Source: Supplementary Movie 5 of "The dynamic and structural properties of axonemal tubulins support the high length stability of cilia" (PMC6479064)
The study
The authors extract tubulin from flagellar axonemes of the green alga Chlamydomonas reinhardtii, purify it away from other proteins, and film how it assembles into microtubules in vitro, with bovine brain tubulin as the comparison.

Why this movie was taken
It is one of several examples used to examine how the ends of axonemal microtubules behave over time. There are no cells. A stabilised seed made from bovine brain tubulin (GMPCPP) is fixed to a coverslip, and axonemal tubulin with GTP is added at 28 °C. Imaging is label-free interference reflection microscopy in a single panel: microtubules appear dark on a grey background, and seed and new polymer are not colour-coded. The plus and minus ends are not marked. The printed clock runs from 00:00 to 15:00, read as min:s; 181 frames fit the stated 0.2 frames per second, about 5 s apart. The scale bar length, tubulin concentration and exact tubulin fraction are not stated for this movie.

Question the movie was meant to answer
How do the length, shape and contrast of the microtubule change at each end over time, and are the changes steady or variable?

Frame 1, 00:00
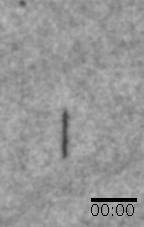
The system is a single microtubule rebuilt outside the cell: αβ-tubulin from *Chlamydomonas* flagella, with GTP, is offered a short template of bovine brain tubulin locked in place by GMPCPP. GMPCPP is hydrolysed very slowly, so the seed should persist while the axonemal polymer on it comes and goes. In other microtubules, GTP-tubulin adds to protofilament ends, hydrolyses its GTP after incorporation and leaves a GDP lattice held together by a cap of newer subunits. Losing that cap triggers catastrophe and rapid shrinkage, and the plus end usually grows faster than the minus end. In the flagellum, doublet architecture and bound proteins stabilise this tubulin. Here they have been removed, so the movie probes what the tubulin does by itself at each end.

At 00:00 the polymer is a short, straight rod, about as long as the scale bar, and almost evenly dark, with no long extension from either end. It is therefore probably mostly seed. One tip fades slightly, which could be a short or uneven new extension, but optical blur or a tip lying farther from the glass would look similar. Neither polarity nor the seed boundary can be read from this frame, and growth cannot be judged yet.

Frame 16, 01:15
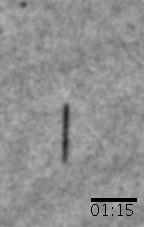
Axonemal tubulin is now adding to both ends of the template, so the purified protein can elongate a brain-tubulin seed without any flagellar partner. By 01:15 the rod is longer by roughly a quarter of the scale bar. After allowing for a slight drift, the end away from the scale bar has gained about twice as much as the other, making it the probable plus end, though one short interval cannot settle polarity.

That faster end advances little at first and gains most of its length after about 00:50, while the slower end creeps outward more evenly. Early hesitation could reflect the cost of starting a lattice on a blunt seed, or chance variation in subunit addition and loss. Neither end shows a clear shortening episode, so the tips probably keep their stabilising caps.

The polymer stays straight. It darkens along its whole length, the seed region included, so focus or height above the glass explains this better than added tubulin.

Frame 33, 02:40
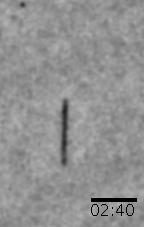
Both ends keep assembling, but the microtubule lengthens more slowly than before, by about a sixth of the scale bar compared with a quarter in the previous, slightly shorter interval. The small net gain is probably the difference between much larger numbers of subunits arriving and leaving, so the pace can wander without a change in conditions. One microtubule is unlikely to have depleted the tubulin pool.

The probable plus end, away from the scale bar, advances in small steps spread over the interval and, after drift is allowed for, gains at least twice as much as the other, which strengthens the polarity assignment. The opposite end barely moves until about 02:10–02:20, then extends, so its earlier even creep does not hold. That tip also changes from faint and tapered to darker and more sharply bounded. Lagging protofilaments may have filled in a ragged end, but the tip settling closer to the glass would look similar. Neither end shows sustained shortening, so there is no sign of catastrophe.

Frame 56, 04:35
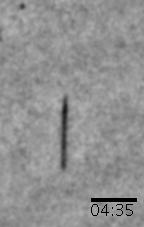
The microtubule is still gaining axonemal tubulin at both ends, but more slowly overall: it adds about a sixth of the scale bar again, this time over a longer interval. After drift is allowed for, the two ends share the gain about equally, so this interval adds nothing to the polarity assignment, which rests on the probable plus end's earlier lead.

The end nearer the scale bar extends in small steps until about 04:00, then pauses, and stays blunter. The probable plus end only creeps forward at first and makes most of its advance after about 04:00, when its tip becomes a faint, narrow taper beyond a darker shaft that does not itself advance. One explanation is that some protofilaments are running ahead of their neighbours, leaving an incomplete wall with less tubulin per unit length. An extension rising slightly off the glass would also lose contrast, and the two cannot be separated here. The two ends therefore vary independently, which points to local events at each tip rather than a change in the shared tubulin pool. Neither end shows a catastrophe.

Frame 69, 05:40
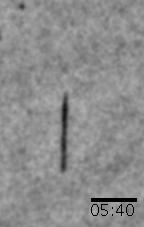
Tubulin is still being added at both ends, at about the same overall pace as before: the microtubule gains roughly a twelfth of the scale bar in 65 s. The gain is not clearly unequal between the ends. This interval therefore adds nothing to the polarity assignment, which rests on the probable plus end's earlier lead.

Nearly all of the growth falls in the first half. The probable plus end advances between about 04:35 and 05:00, and the end nearer the scale bar takes most of its gain in one small step at about 05:00–05:05. Both then stall until 05:40. A shared pause could reflect a change affecting the whole microtubule, but two tips that grow in short, irregular bouts will also pause together by chance, and one interval cannot separate these.

The probable plus end keeps a faint, narrow tip, while the full-contrast shaft behind it barely advances, so the pale stretch lengthens. Lagging protofilaments show no sign of catching up with the leaders, though a tip slightly off the glass could look the same. Neither end shows a catastrophe.

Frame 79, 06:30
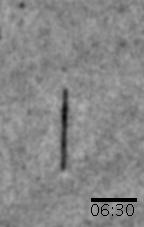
The microtubule's growth is now one-sided: the probable plus end supplies all of the net gain, roughly a twelfth of the scale bar in 50 s, while the opposite end stalls or loses a trace. After drift is allowed for, the plus end advances mostly between about 05:55 and 06:15, then pauses. This favours the polarity assignment and local variation at each tip.

The plus-end taper gives way to a blunter but still paler segment beyond the dark shaft. The leaders may have been joined by neighbours at the very tip, but the pale stretch has lengthened and the dark shaft has not advanced into it. An incomplete wall or a segment held slightly off the glass could explain it.

The other end's slight retreat is near the blur limit and is not a catastrophe. A bright patch persists just beyond it from about 06:05. In interference reflection, contrast can invert with height, so a raised extension could be hidden there, although an optical fringe is also possible.

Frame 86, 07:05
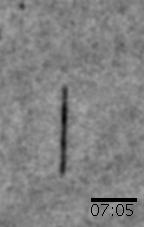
The microtubule is lengthening at both ends again, by about a sixth of the scale bar in 35 s, clearly faster than in the last interval. After drift is allowed for, the end nearer the scale bar gains at least as much as the probable plus end. Its stall was therefore temporary, and this interval gives no support to the polarity assignment.

At the nearer end, the bright patch fades by about 06:40 and is gone by 06:50 as the dark shaft advances into its place; a faint taper follows by 07:05. A raised extension settling onto the glass would explain this, so some of the apparent growth may be tubulin added earlier, though a fading optical fringe with new assembly also fits.

The plus-end segment becomes very faint at 06:40–06:50, then regains contrast and advances from 06:55. Such quick recovery, with little loss of length, favours a tip moving vertically over protofilaments being lost and refilled, but does not exclude an incomplete wall. Neither end shows a catastrophe.

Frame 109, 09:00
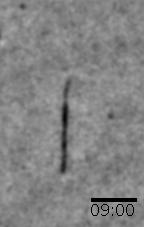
The probable plus end is now extending as a thin, bent structure, which suggests axonemal tubulin is lengthening this end without completing the wall. After drift is allowed for, that end gains about a sixth of the scale bar, mostly from 07:25 onward. The other end loses a trace, mainly its faint taper, by 07:45, then stays blunt, so growth is one-sided again without a catastrophe.

The pale plus-end segment reaches about half a scale bar while the dark shaft behind it does not advance. It starts to lean by 07:45–08:00 and curves further to 09:00, always to the same side. A complete microtubule is stiff and would rarely hold such a bend over this length unless something constrained it. A few connected protofilaments, or an open sheet, would be softer and can curve intrinsically. The sharp step in contrast fits too, shifting the balance from the vertical-movement reading at 07:05 toward an incomplete wall, although sticking to the glass or a raised tip remains possible.

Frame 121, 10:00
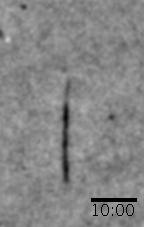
The end nearer the scale bar probably reveals polymer that was already there. Its dark edge holds still until 09:35, then jumps outward by about a fifth of the scale bar within 5 s and stops, far faster than this microtubule has grown before. A bright patch just beyond the tip, strongest from 09:10 to 09:35, vanishes with the jump, and the newly dark end then swings slightly sideways. This repeats the 06:05–06:50 sequence and favours a raised extension settling onto the glass, although a burst of assembly is not excluded. The one-sided growth I described at 06:30 and 09:00 may therefore have hidden growth at this end, weakening the polarity assignment.

The probable plus end makes no clear net gain. Its pale segment stays bent to the same side throughout and dims a little by 10:00, while the dark shaft behind it does not advance. The segment is palest next to the shaft and somewhat darker farther out. A filament simply rising away from the shaft should fade steadily toward its tip, so this pattern leans toward an incomplete wall, although an arched segment remains possible. Neither end shows a catastrophe.

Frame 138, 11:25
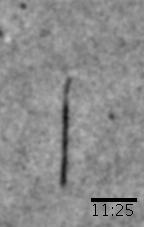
Tubulin addition now shows at the end nearer the scale bar, which gains roughly a twelfth of the scale bar in 85 s, allowing for drift. Most of it comes after 10:40, with no repeat of the sudden jump. The length revealed then stays dark and is not lost, which fits polymer settled near the glass, though a retained burst of assembly would look the same. This end also swings sideways without losing contrast, so it is probably loosely held and flexing thermally.

The probable plus end barely lengthens. Its pale segment recovers from the slight dimming at 10:00 within seconds, then keeps the same bend and roughly the same contrast, about two-thirds that of the seed region, with a paler stretch still separating it from the dark shaft. So stable an intermediate contrast is easier to explain by a wall lacking some protofilaments than by a freely moving raised segment, but a segment held at a fixed height remains possible. A bright patch appears beyond this tip from about 10:50 and is still there at 11:25, so raised polymer could be hidden farther out. Neither end shows a catastrophe.

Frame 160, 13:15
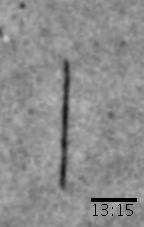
The probable plus end fills in and then lengthens in quick succession. Until 12:00 its pale segment stays bent, with a bright patch beyond the tip. From 12:05 full contrast sweeps outward from the old edge of the dark shaft, covering about two-fifths of the scale bar by 12:25, while the existing tip does not advance and even seems to draw back slightly. The segment straightens as this happens and ends as dark as the rest of the polymer. Lagging protofilaments growing rapidly along the incomplete wall would darken, stiffen and straighten it in this order, and this is my preferred reading. A complete but raised segment zipping down onto the glass could look similar.

The tip then jumps about a quarter of the scale bar between 12:30 and 12:35 as the bright patch disappears. This new stretch appears pale and darkens over the next 20 s. Raised polymer settling probably contributed here, since the patch lay where the dark polymer appeared, but rapid assembly is not excluded.

The tip kinks to the opposite side, then nearly straightens by 13:15, probably flexing freely. It gains about a sixth of the scale bar after 12:40. The other end gains slightly. Neither shows catastrophe.

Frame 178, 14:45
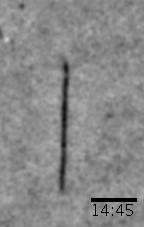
Net growth is now one-sided in the other direction: the end nearer the scale bar keeps adding tubulin, while the probable plus end has almost stopped. After drift is allowed for, the nearer end gains about a fourteenth of the scale bar in 90 s, no slower than in the previous interval, and stays narrow and blunt. The probable plus end's dark shaft makes no clear gain, so its quicker advance before 13:15 was not sustained and the polarity assignment gains no support. One tip growing while the other pauses again points to local events rather than the shared tubulin pool.

That plus end carries a faint tip that leans to one side from about 13:30 and is a short taper beyond the shaft by 14:45. A few protofilaments running ahead and curving outward would explain it, as would a flexing tip rising off the glass.

The length added at 12:05–12:35 remains dark and nearly straight, apart from a slightly paler stretch just behind the tip. Its persistence fits a largely complete wall near the glass, but does not show whether the outermost part settled or assembled rapidly. Neither end shows a catastrophe.

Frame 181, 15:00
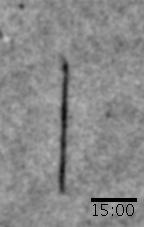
The microtubule ends the movie without measurable net assembly or catastrophe: over these 15 s, changes at both ends stay within drift and blur. The probable plus end's leaning taper almost disappears at 14:55, then returns by 15:00 while the dark shaft stays put. Such quick recovery favours a flexing tip changing height over protofilaments being lost and rebuilt, though curved protofilaments could themselves be what flexes. The opposite tip does not retreat.

Over the whole movie, axonemal tubulin has lengthened the polymer from about one scale bar to nearly three, extending both ends without flagellar partners. Visible growth was variable and poorly matched between ends. It included pauses, a pale plus-end stretch that lasted minutes and then darkened outward from the shaft within about half a minute, and two abrupt tip jumps that may include raised polymer settling. Polarity and wall completeness remain unproven. The absence of catastrophe suggests stabilising caps persisted, but one microtubule over 15 min cannot give a catastrophe rate.

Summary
The movie shows purified flagellar tubulin extending a brain-tubulin template from both ends, so assembly does not require the flagellum's doublet architecture or partner proteins. In other microtubules, GTP-tubulin adds at the tips and a cap of newer subunits protects the older GDP lattice. The absence of catastrophe here suggests that caps persisted, although they were not imaged.

The polymer grew from about one scale bar at 00:00 to 1.6 at 04:35, 1.9 at 07:05, 2.3 at 11:25 and nearly 2.9 at 15:00. After drift is allowed for, the end away from the scale bar supplied about three-fifths of the gain, making it the probable plus end. Its dark shaft stopped advancing early, and the polymer added beyond it stayed paler, bent to one side from about 08:00 until 12:00. From 12:05 to 12:25 full contrast swept outward along this stretch as it straightened, most simply explained by lagging protofilaments growing along an incomplete wall. The tip then jumped at 12:30–12:35. A similar jump had occurred at the nearer end (09:35–09:40). Raised polymer settling probably contributed to both jumps, though bursts of assembly are not excluded. After 13:15 the plus end nearly stalled while the nearer end kept growing.

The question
Partly. Length change is clearly variable: both ends lengthen overall (00:00 versus 15:00), but they pause and advance unevenly, without sustained shrinkage. Shape differs between ends. The nearer end is usually straight and blunt, while the probable plus end becomes tapered (04:35), pale and bent (09:00, 11:25), dark and nearly straight (13:15), then tapered again (15:00). Contrast varies along the polymer and over time, with a sharp pale-to-dark step from 09:00 to 11:25. The stable intermediate contrast, palest next to the shaft, and the later outward darkening favour an incomplete wall. The frames cannot exclude polymer above the glass, so they do not prove tip structure or give true rates during the jumps. Polarity is inferred only from growth.

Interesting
1. The probable plus-end extension bends one way at 11:25, but its tip leans the opposite way at 15:00. A curved sheet could twist or reform, or a complete tip could flex. I am confident of the reversal, not its cause. Faster imaging with height measurement, plus cryo-electron tomography of tips, could separate these.

2. A very dark stretch persists near the seed's original plus-side end (04:35, 07:05, 11:25, 15:00), and the dark shaft stopped for minutes just beyond it. It could mark an attachment point close to the glass or a wall defect where brain and axonemal lattices meet, beyond which fewer protofilaments continue. I cannot choose between them. Labelled seeds and varied anchoring would test this, with electron microscopy of the junction.

3. A bright patch preceded each abrupt tip jump and vanished with it. I am moderately confident that it marks raised polymer with inverted contrast, which would make some apparent pauses and bursts misleading. It does not explain the outward darkening at 12:05–12:25, which happened behind the patch. Simultaneous fluorescence of lightly labelled axonemal tubulin, with shallow and deep illumination, would show whether polymer was already there and whether the wall gained tubulin.

